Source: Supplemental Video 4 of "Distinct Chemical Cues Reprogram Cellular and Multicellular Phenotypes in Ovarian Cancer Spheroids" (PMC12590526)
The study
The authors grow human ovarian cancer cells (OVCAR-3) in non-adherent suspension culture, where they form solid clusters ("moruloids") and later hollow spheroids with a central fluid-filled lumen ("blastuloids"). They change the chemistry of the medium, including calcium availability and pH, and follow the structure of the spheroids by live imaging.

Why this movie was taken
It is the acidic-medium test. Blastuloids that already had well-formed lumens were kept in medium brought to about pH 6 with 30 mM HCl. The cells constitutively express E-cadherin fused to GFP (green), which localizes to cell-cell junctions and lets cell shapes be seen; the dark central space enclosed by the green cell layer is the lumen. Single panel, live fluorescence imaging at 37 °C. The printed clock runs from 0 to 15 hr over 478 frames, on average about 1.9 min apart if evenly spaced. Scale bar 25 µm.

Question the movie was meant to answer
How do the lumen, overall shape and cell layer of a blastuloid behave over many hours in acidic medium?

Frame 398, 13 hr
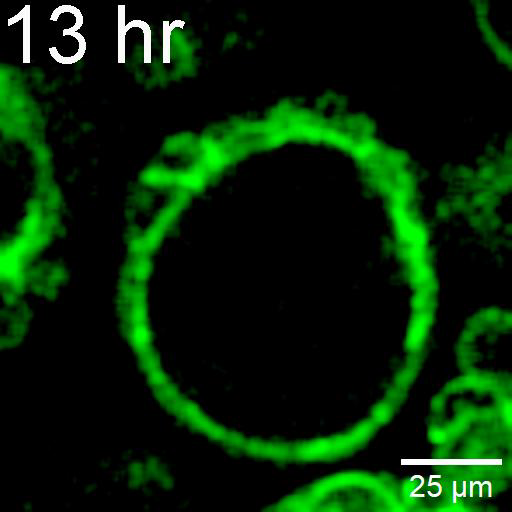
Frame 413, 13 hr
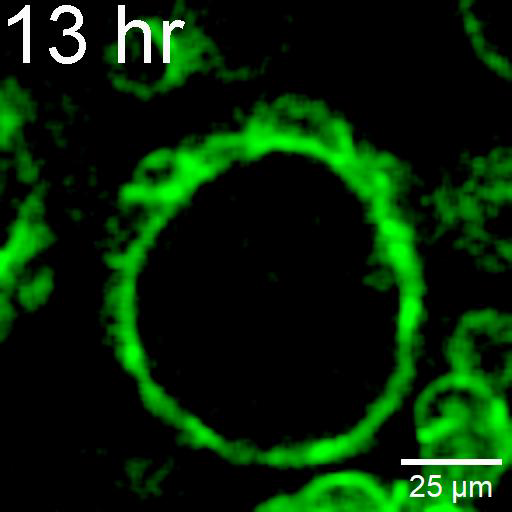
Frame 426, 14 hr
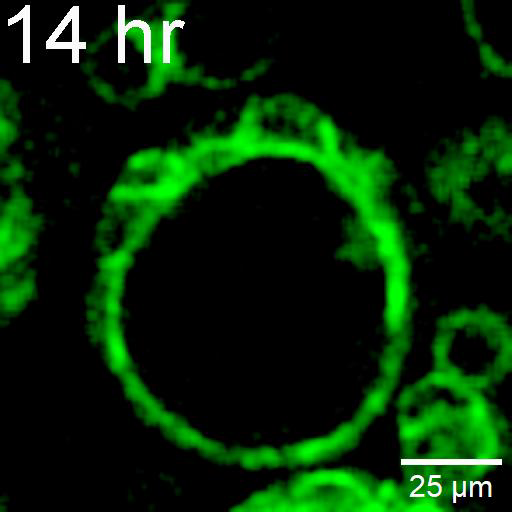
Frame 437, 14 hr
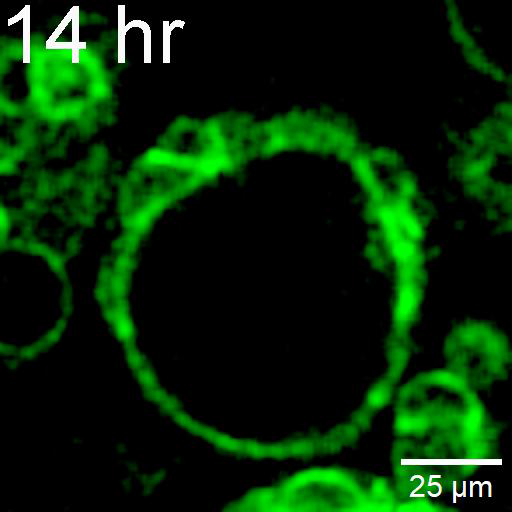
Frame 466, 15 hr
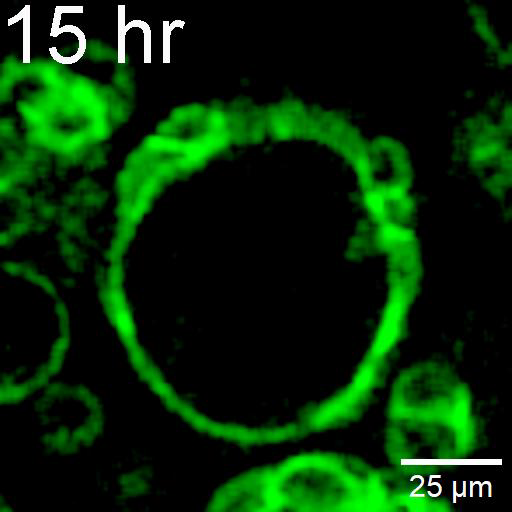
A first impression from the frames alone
A weakly labelled cell's place in the wall closes and an attached cell-sized body then projects into the lumen, without deflation. Seen: a stretch about 12 µm wide, nearly without signal at frame 382, is spanned by strongly labelled wall by frame 396. A body on the lumen side of that place is visible from about frame 409, reaches about 10 µm, and is still attached at frame 478. Sectioned lumen width falls with the closure while height stays near 73 µm. Established: other epithelia extrude cells while neighbours close beneath them and keep the barrier. Inference: neighbours converged on the outer side and displaced this cell toward the lumen, so the ring lost one cell's length. A stall lasting about two hours without release would be unusual, and acid may slow completion. A change of section at the same time remains a real alternative.

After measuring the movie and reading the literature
A dim wall patch closes; a body protrudes inward
In one hollow ovarian cancer spheroid kept in acid, a faintly labelled patch about one cell wide in the wall closed within about 20 minutes, and a cell-sized body was later seen attached at that place inside the cavity, which stayed open; whether it is the same cell is likely but unproven.

This rests on one event in one spheroid. The tests that would prove extrusion (z-stack, nuclear, actin and death labels) and an effect of acid (a neutral movie at the same frame rate) are missing and cannot be run on these files.

For about nine hours one stretch of the wall, mostly 11-15 µm long, carried almost no E-cadherin-GFP. Faint outlines on both sides suggest a poorly labelled cell and not a hole, and the lumen stayed inflated. Near 12.7 h the stretch closed, from 11.2 µm at frame 384 to zero at 393, in about 18 minutes. In single frames the outline has two sides; the outer brightens and seals while the inner bows toward the lumen. A rounded body, 6-9 µm deep, is clear at that place from frames 408-409 to the end.

The wider ring keeps its pattern during closure (correlation 0.94-0.98), whereas known section changes drop it to 0.29-0.61. But this test leaves out the seam and its near neighbours, and the upper neighbours alone fell to 0.56 at frame 393. A local slide out of plane remains possible.

Several measurements weaken the link between closed cell and later body. Lumen-side signal during closure, about 10 µm2, is within the extremes of earlier single frames and centred above the gap, moving near the seam only at 396-404. The body almost vanishes at 405-407. It is brighter than the weak stretch. Tissue below the seam did advance about 10 µm more than the far ring, but mainly after closure, which fits piling up of neighbours as well as extrusion. The perimeter fell 4.4 µm, less than the patch. Growth after 436 coincides with a section change.

The best reading is still displacement of the weak cell toward the lumen, about 50%, from the order seen in single frames. A slide out of plane (25%) and piling up of neighbours (20%) are live. An earlier weak patch filled without leaving a body. 'Stalled' means only unreleased in the 2.8 h left; body-like signals also occur without acid.

The paper reports a stable lumen and cells largely locked in place and plots diameter and circularity; I found no mention of this event. SI Fig. 6B on acid viability was not viewed. The nearest paper opened describes polarity markers on both surfaces of these spheroids. Extrusion itself is well known elsewhere (abstracts). The modest value is a lead: a steady lumen need not mean a static wall.

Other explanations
1. Local slide or tilt out of plane, with another cell's inner bulge entering the section (~0.25). For: single plane, flicker at 405-407, upper-sector correlation 0.56 at 393. Against: the wider ring is unchanged at closure and the dim outline is seen on the inner side.
2. Neighbours pile up inward after the gap closes, so the body is an ordinary wall cell (~0.2). For: convergence mostly after closure, wall thickening, a brighter body, quantified signal clear only from ~411. Against: faint outlines on the lumen side at 392-404.
3. The weak cell regains label in place (<0.05). Against: the gap narrows from its edges.
4. Splice or display artefact (<0.02): no duplicates; frame difference at 393 is only slightly raised.
Not a rival but open: the displaced body may be dying or debris. The paper reports viability preserved at this pH in general.

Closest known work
Nearest opened: PMC8358442 (keyword passages): OVCAR-3 blastuloids with temporally dynamic lumens; rearrangement stops on maturation; polarity markers on outer and lumenal surfaces. Same system, no extrusion in the passages read. Left as new: one possible inward loss of a wall cell in an acid-treated blastuloid. Because of the double polarity, 'apical' should not be claimed.
Not opened, abstracts only: PMC8860846 (review: extrusion keeps the barrier), PMC4337653 (S1P2-dependent apical extrusion, defects in tumours), PMC6224566 (vSrc cells extruded in zebrafish); PMC6707221 (E-cadherin loss, extrusion to the basal side); PMC10632478 and PMC10486482 (E-cadherin dysfunction and extrusion). These establish the kind of event in other tissues.
Searches for ovarian blastuloids and for acid with extrusion gave no match; open-access titles and abstracts only.

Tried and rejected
Whole-section change at closure: not found, but the test excludes the seam and its near neighbours, and the upper neighbours do change at 393.
Ring losing one cell's length: not supported (4.4 against 11.5 µm).
Lower-side tissue driving closure: not supported; most of the extra movement comes later (some tracks near the seam merged).
Lumen-side signal onset at 387 as proof: rejected; small and off-centre.
Earlier weak patch, frames 5-58: fills without a lasting body, so 1 of 2 weak patches was followed by one; section also changed there.
Acid-specificity: not supported; body-like signals without acid in Videos 1 and 2.

